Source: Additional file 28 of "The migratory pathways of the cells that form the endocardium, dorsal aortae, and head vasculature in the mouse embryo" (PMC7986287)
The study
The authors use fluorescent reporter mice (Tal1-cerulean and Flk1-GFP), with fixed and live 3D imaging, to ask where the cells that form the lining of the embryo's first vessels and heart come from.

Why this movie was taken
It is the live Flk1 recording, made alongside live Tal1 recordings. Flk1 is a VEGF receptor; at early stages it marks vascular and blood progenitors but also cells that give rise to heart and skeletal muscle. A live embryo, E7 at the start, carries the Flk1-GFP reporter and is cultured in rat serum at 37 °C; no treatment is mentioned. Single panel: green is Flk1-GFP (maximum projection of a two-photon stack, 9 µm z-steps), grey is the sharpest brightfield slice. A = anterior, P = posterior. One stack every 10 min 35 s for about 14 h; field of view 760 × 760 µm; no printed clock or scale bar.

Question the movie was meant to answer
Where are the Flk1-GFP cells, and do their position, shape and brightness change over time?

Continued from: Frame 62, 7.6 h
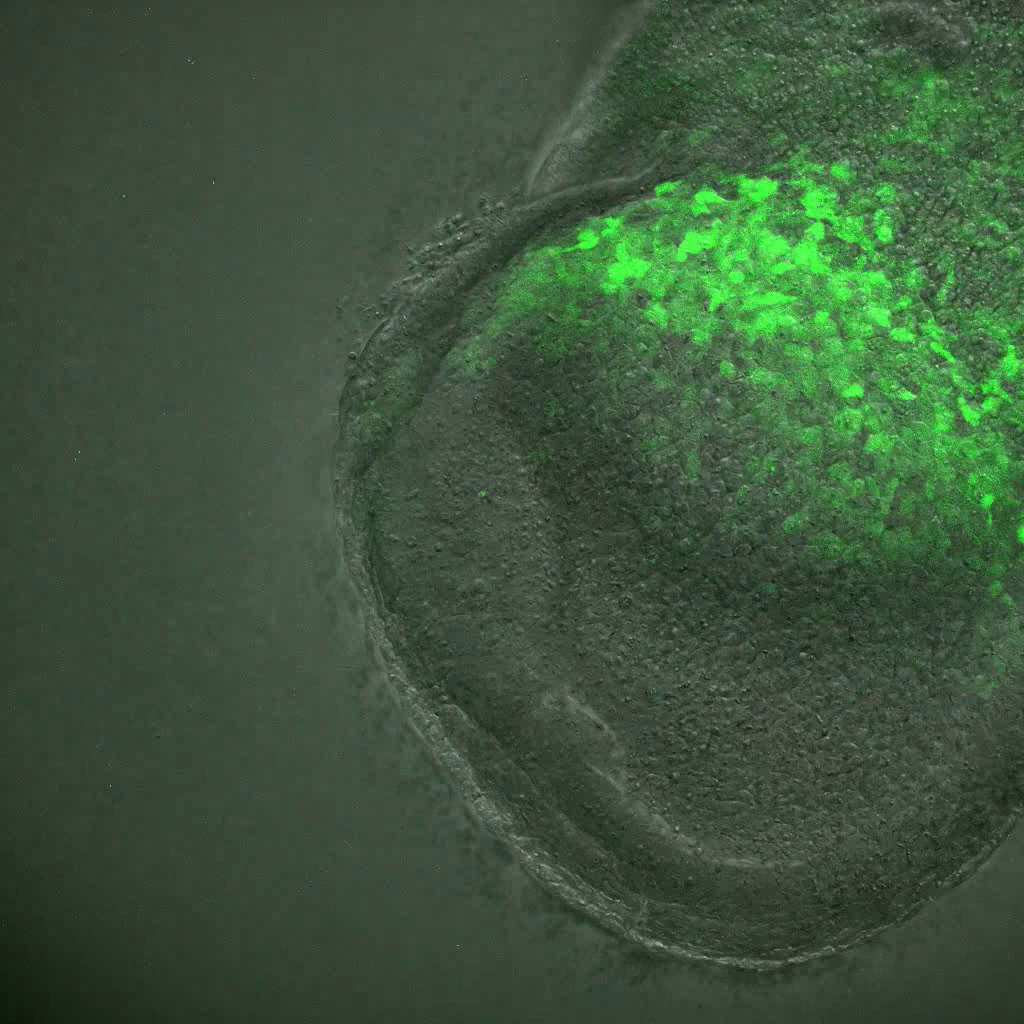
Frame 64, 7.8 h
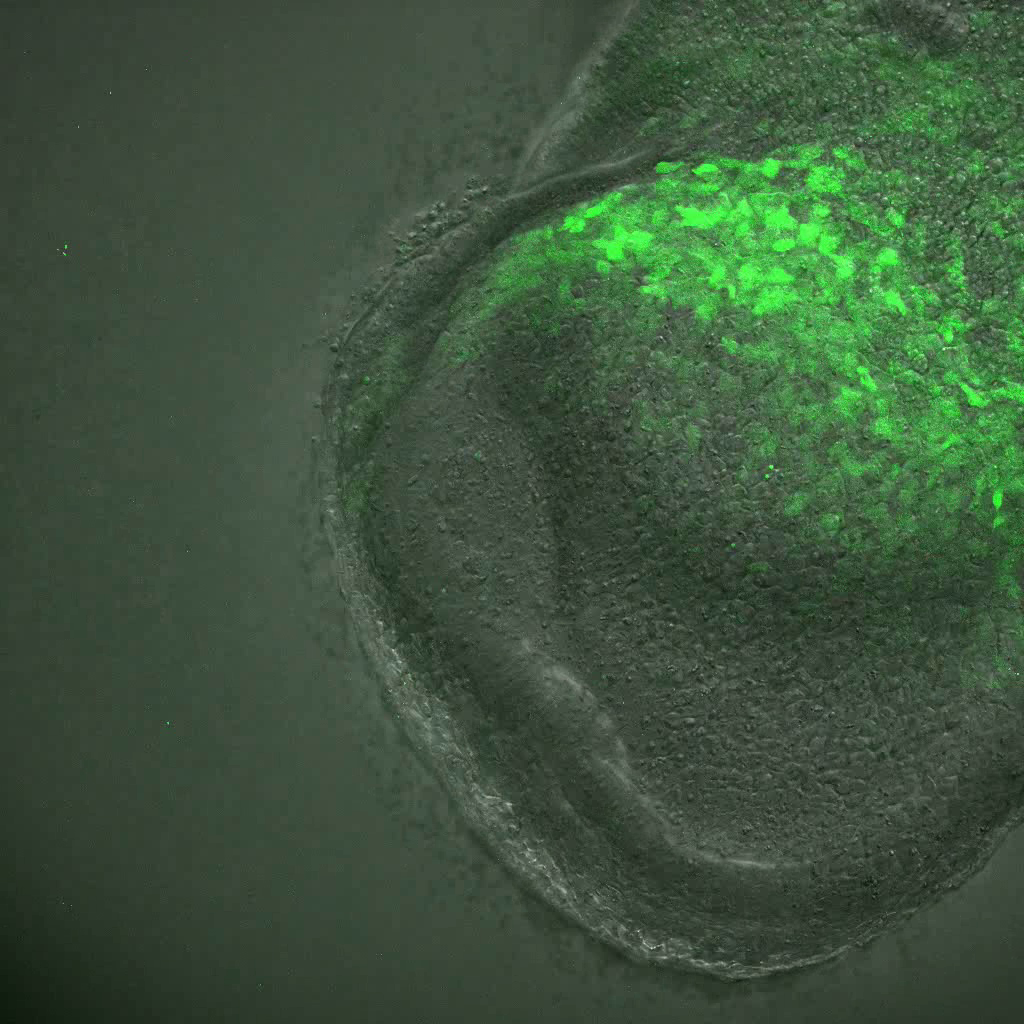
Flk1-positive mesoderm continues to reshape cell by cell while its overall layout changes little. The anterior pointed profile I described at 7.6 h does not last: by 7.8 h a compact body and an elongated neighbour occupy its place. That suggests a retracted protrusion or shifting contact between two cells, not sustained migration. Just behind it, a compact bright profile becomes lobed, while boundary cells appear as smooth ovals along the fold. These cells move roughly 15-20 µm proximally, much of it shared with the fold, so rolling or stretching remains likely.

Farther posterior, a bright profile at the distal edge of the strong domain elongates, and another gains a slender process toward its neighbours. More distally, one bright cell becomes a tapered body joined by a thin link to a smaller one; extension, fragmentation or division could explain this. Such contacts could precede endothelial network formation, but they are too sparse and brief to show a vessel. The distal tip remains negative.

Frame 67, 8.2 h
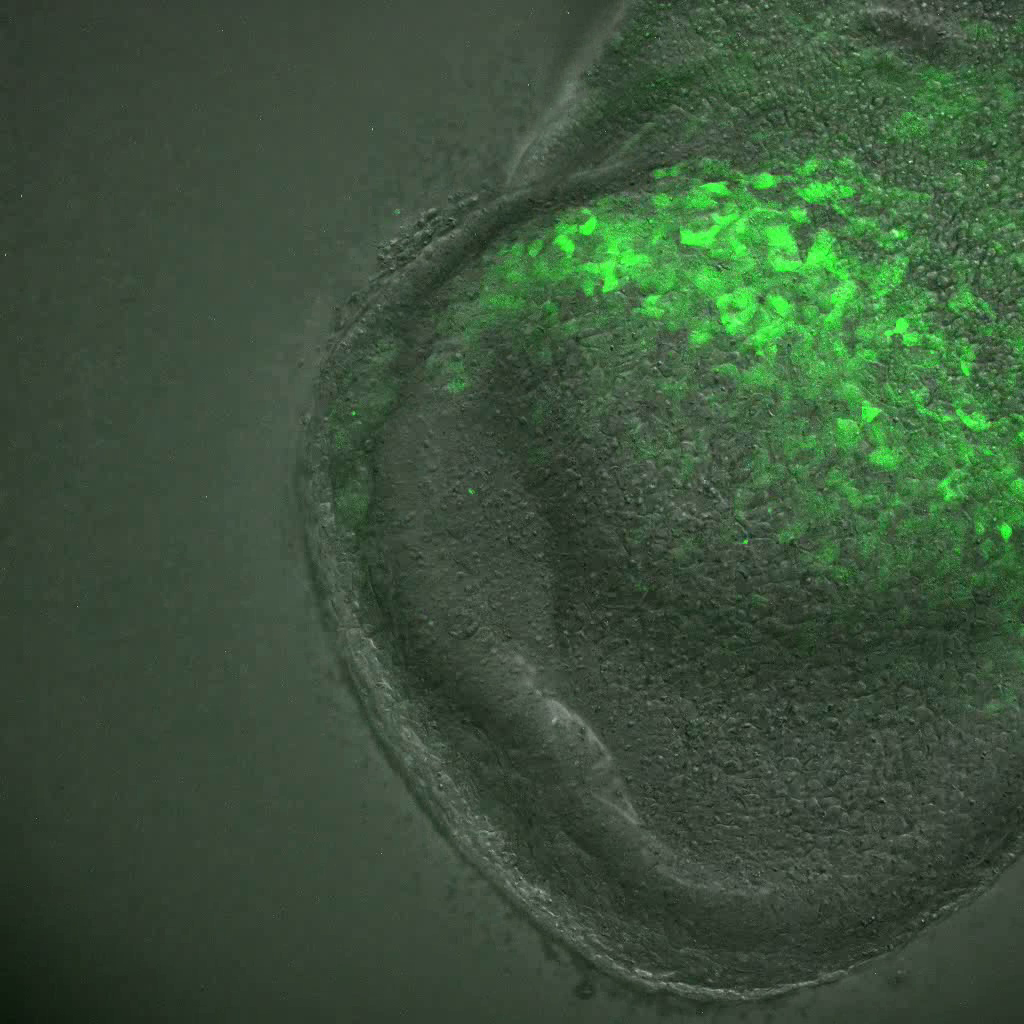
Flk1-positive cells keep changing shape and contacts while embryo growth and drift move the whole domain. The brightest cells shift about 15-20 µm distally, close to the roughly 15 µm advance of the distal wall, so they gain no clear ground on the negative tip and the proximal shift of 7.8 h is reversed.

Near the distal margin of the crowded region, several cells form a small ring around a dim centre by 8.1 h, still present at 8.2 h. Endothelial precursors could begin to assemble this way, but earlier gaps closed and one negative cell encircled by positive neighbours would look the same.

Farther posterior, the elongated cell becomes forked at 8.1 h, then compact and triangular, consistent with exploratory protrusions being extended and withdrawn. The tapered distal cell rounds up, and its small linked body is no longer beside it; retraction and separation both remain possible.

Weak signal persists in the anterior wall, which moves outward about 20 µm, so mesoderm there is probably being carried along.

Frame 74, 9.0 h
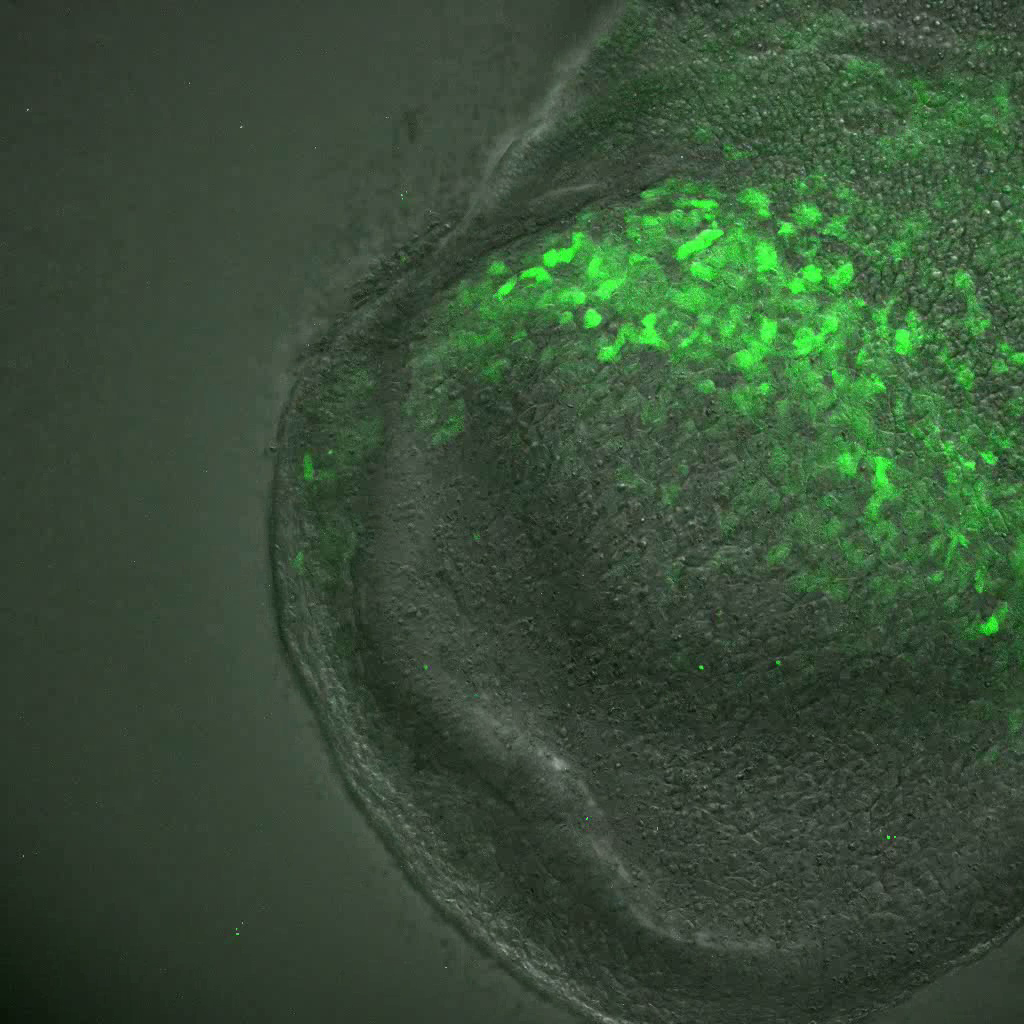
Flk1-positive cells near the embryonic/extra-embryonic boundary are becoming more elongated and aligned with it, while growth stretches the mesoderm distally. The leading anterior cells form a short file parallel to the fold, and behind them a broad bright patch resolves by 8.9 h into a rod that persists at 9.0 h. Early endothelial alignment or tissue stretch could explain both. The ring seen at 8.2 h is no longer clear by 8.7 h, so a forming lumen is unlikely. One nearby cell is round from 8.8 h, possibly entering mitosis, without visible daughters.

Boundary cells move only about 15 µm distally, whereas the posterior triangular cell's group moves about 45-50 µm, like the distal cavity lining. A bright cell farther posterior travels about 70 µm while repeatedly changing shape. If it is the same cell throughout, it is a candidate for active migration, though rolling may contribute.

In the anterior wall, a small elongated positive profile becomes distinct, through activation, arrival or exposure. The distal tip remains negative.

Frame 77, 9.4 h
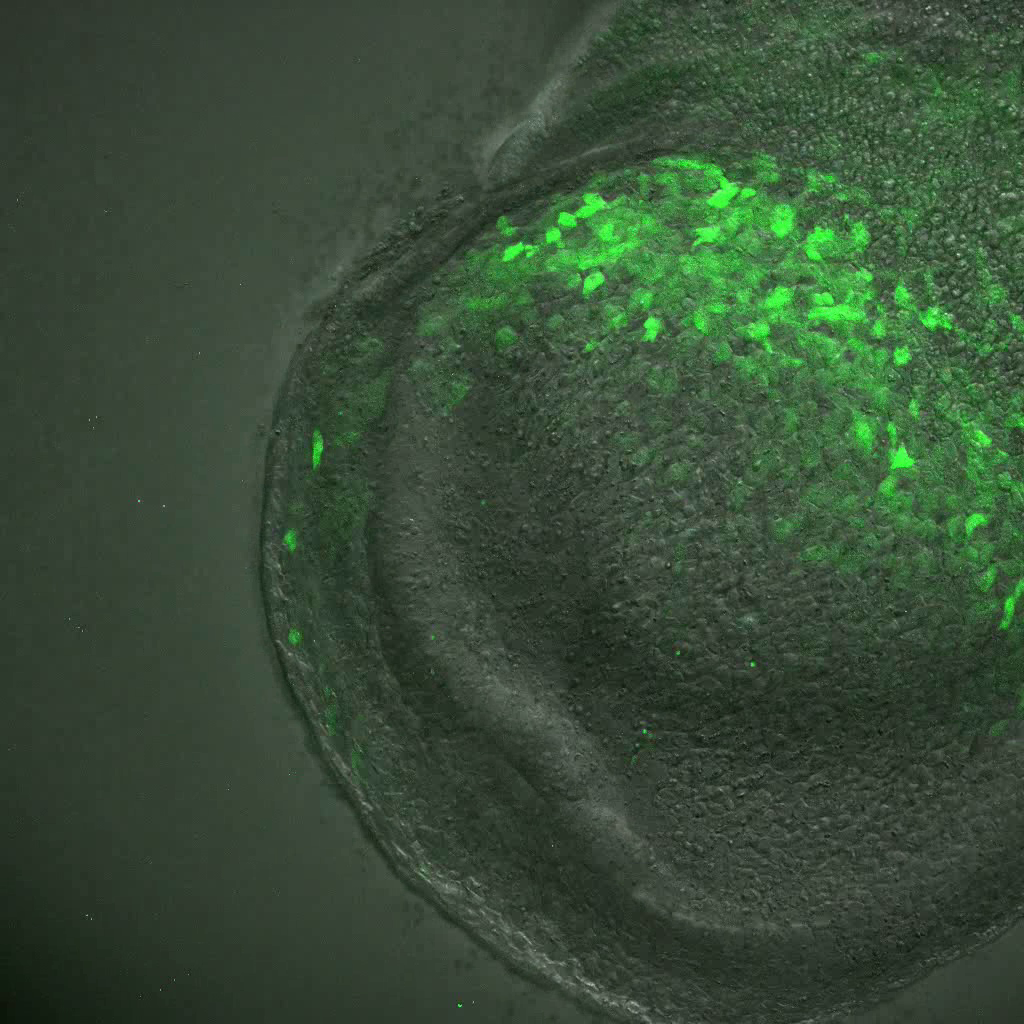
Sparse Flk1-positive cells along the anterior wall become much easier to distinguish, making this the main change. The elongated cell noted at 9.0 h brightens by about half, while the faint spot below it becomes a distinct body and a third appears farther distally. Fainter profiles now form a broken line continuing distally for roughly 200 µm. Some already appear as streaks at 9.3 h, too quickly for one group to have migrated that whole distance. Cells already in the wall are therefore either accumulating reporter or being exposed by a slight roll, and this step cannot separate the two. Endocardial or other heart precursors are possible, but Flk1 cannot settle their fate.

Near the embryonic/extra-embryonic boundary, the rod lengthens toward a slender cell along the fold by 9.3 h, then its body becomes compact while contact seems to persist, consistent with dynamic endothelial-like association. The round cell becomes angular without visible daughters, weakening the mitosis reading. Farther posterior, the elongated cell becomes triangular. Boundary cells and the distal cavity lining share a proximal shift of roughly 20-30 µm, so it is mostly whole-embryo movement.

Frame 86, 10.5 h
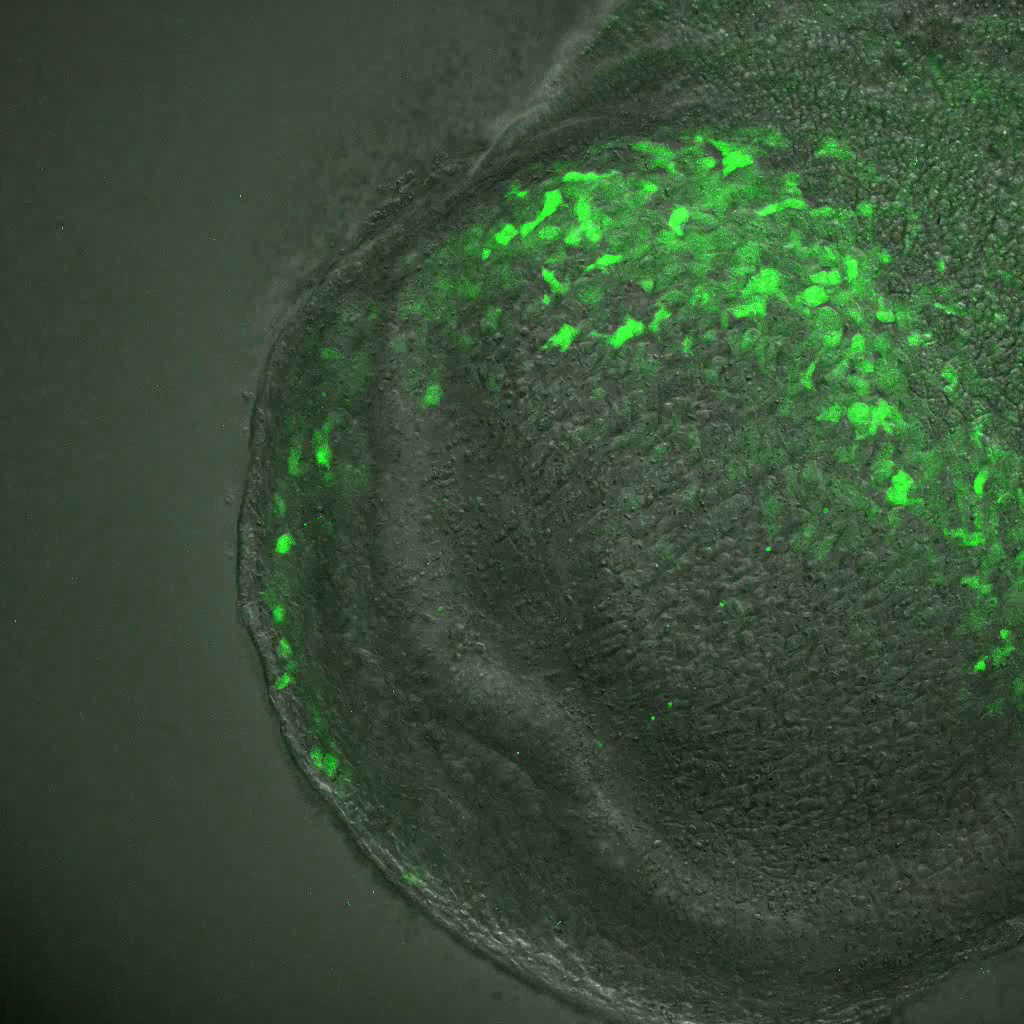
Flk1-positive cells are becoming established along the anterior wall. Faint streaks there turn into a chain of compact bright bodies, from about three resolvable at 9.4 h to about twelve, mostly between 9.9 and 10.4 h, and a paired profile now lies near the chain's distal end. The two cells already visible also brighten, by roughly a quarter and three quarters, while the surrounding medium does not change. The wall moves outward only about 15 µm, and the cavity border beside it barely shifts. This favours reporter accumulation in cells already there over rolling, although cells rising toward the surface would look similar. Endocardial or vascular precursors are plausible; the pair could be daughters or neighbours.

At the distal margin of the proximal domain, several bright cells separate and extend processes from 9.7 h. From 9.8 to 10.5 h one advances about 35 µm anteriorly, roughly 20 µm more than the tissue beside it, and is a candidate for active migration; two neighbours move only about as far as the tissue. In the study's fixed E7.5 Flk1-GFP embryo, similar sparse cells beyond the yolk-sac domain are labelled as endothelial cells leaving the yolk sac.

The rod at the fold shortens into a compact, branched profile by 10.2 h. Contacts remain changeable, with no continuous vessel.

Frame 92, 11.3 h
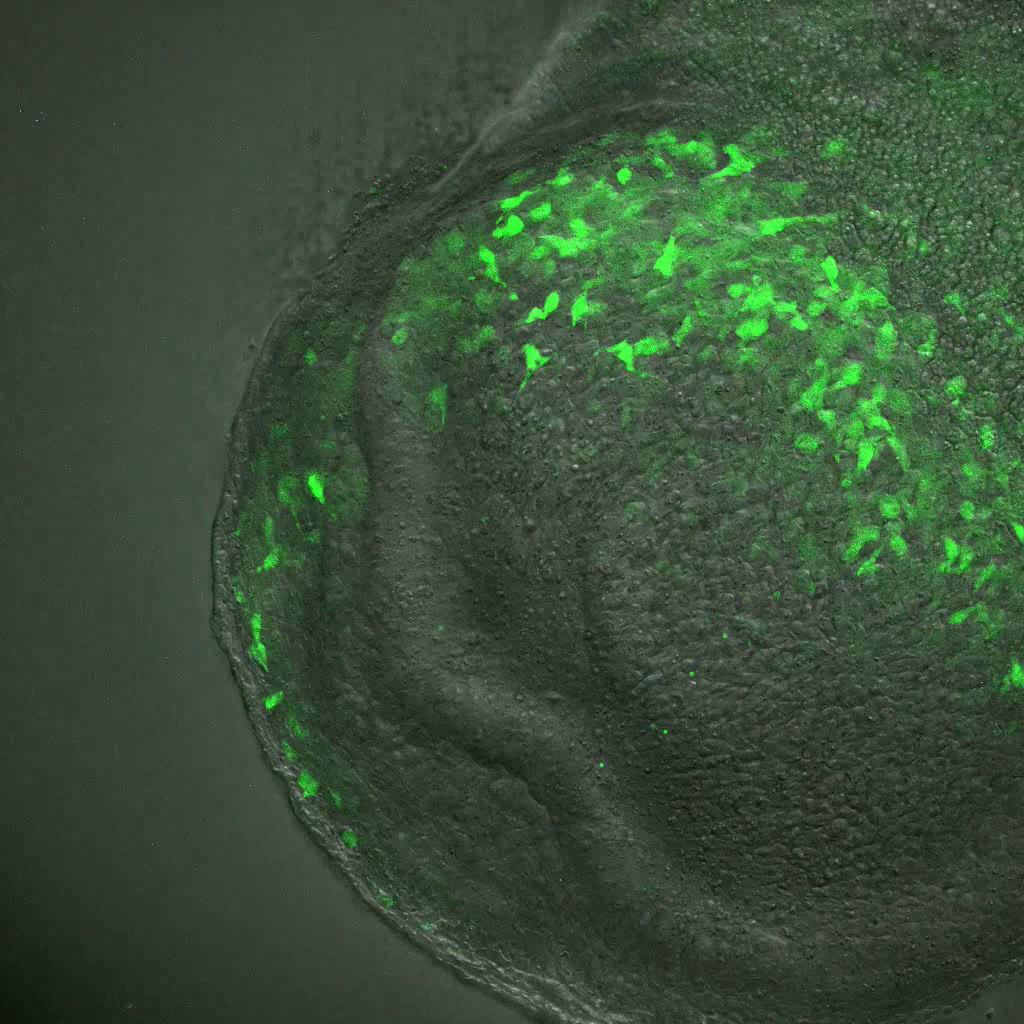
Flk1-positive cells on the anterior side are forming a more continuous population. The diffuse signal beside the anterior-proximal cavity border strengthens and broadens toward the wall, narrowing the break between the strong domain and the wall cells. Mesoderm spreading into the prospective heart region could do this, as could reporter accumulation or slight rolling. Along the wall, compact bodies lengthen parallel to its surface, some appearing joined, and a weaker cell becomes distinct beyond the former pair from about 10.9 h.

At the strong domain's margin, the leading cell becomes star-shaped and advances about 22 µm anteriorly, while its forked neighbour, the cells nearer the fold and the underlying tissue all stay within about 8 µm along that axis. This relative speed of up to about 30 µm/h is within the range of crawling mouse mesoderm (PMC6450669), so the leading cell is probably migrating. The anterior wall also moves outward by 15-20 µm, but it is a different tissue and does not explain the advance. Posterior clusters loosen into pointed cells and shift distally about 40-45 µm, partly carried by tissue growth. Near the fold, one cell holds a slender process. The distal tip remains negative, without a continuous vessel.

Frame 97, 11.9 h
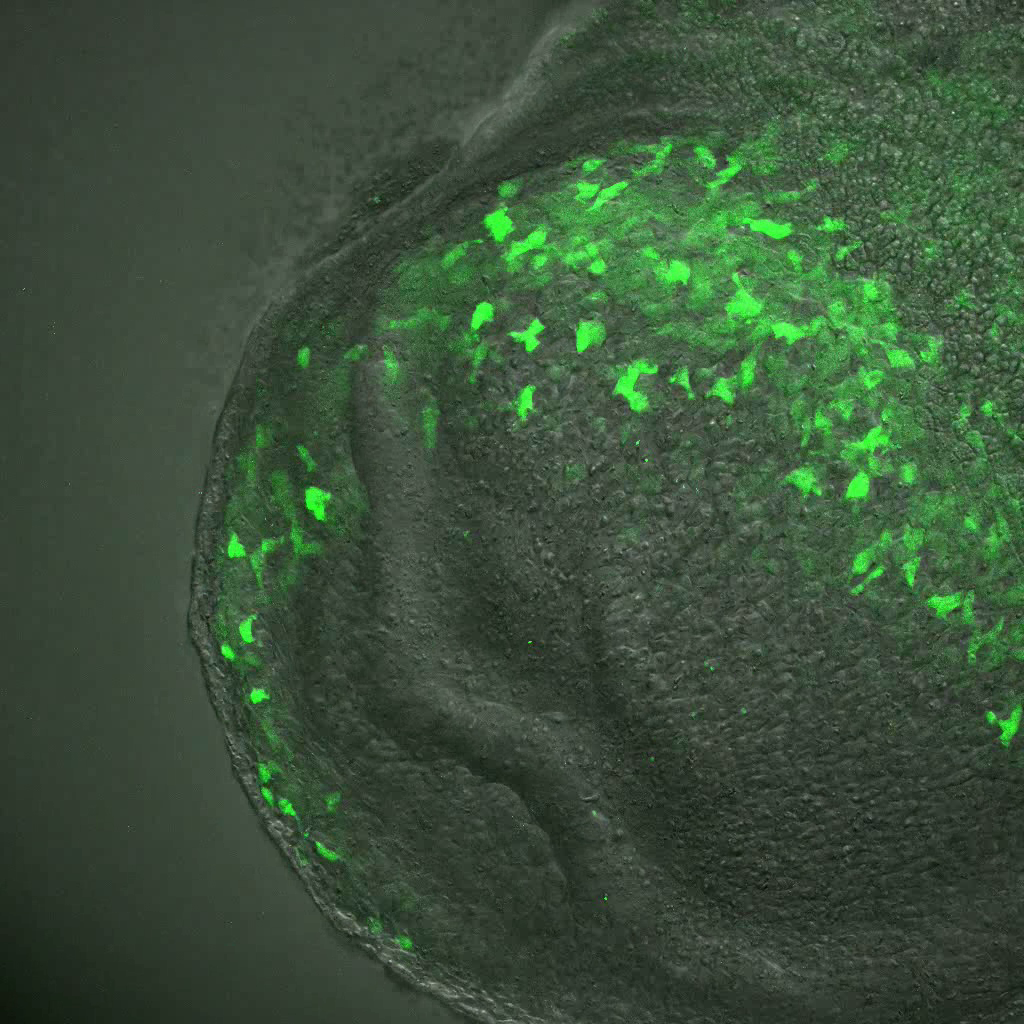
Flk1-positive cells now partly bridge the proximal domain and the anterior wall. The diffuse bridge beside the cavity border resolves into a few distinct cells, some elongated, with a sparse stretch still separating them from the wall cells, which make branched contacts. Along the wall the number of resolvable positive cells rises from about 15 to more than 20 since 11.3 h. Chain cells hardly slide along the wall, yet a weak profile at the far end becomes a distinct positive cell from 11.5 h. This favours reporter accumulation in resident cells over a wave of arrivals, though exposure by rolling remains possible. Heart or endocardial precursors are plausible, but Flk1 cannot decide.

At the strong domain's margin, the star-shaped cell trails a long distal process from 11.4 h, then retracts it and becomes compact. It advances about 27 µm distally and its forked neighbour about 16 µm, whereas cells near the fold and the underlying tissue shift 9-13 µm. Posterior cells move distally by about 15-25 µm, so tissue stretch probably contributes alongside crawling. The cell with the slender process near the fold thickens; no continuous vessel appears.

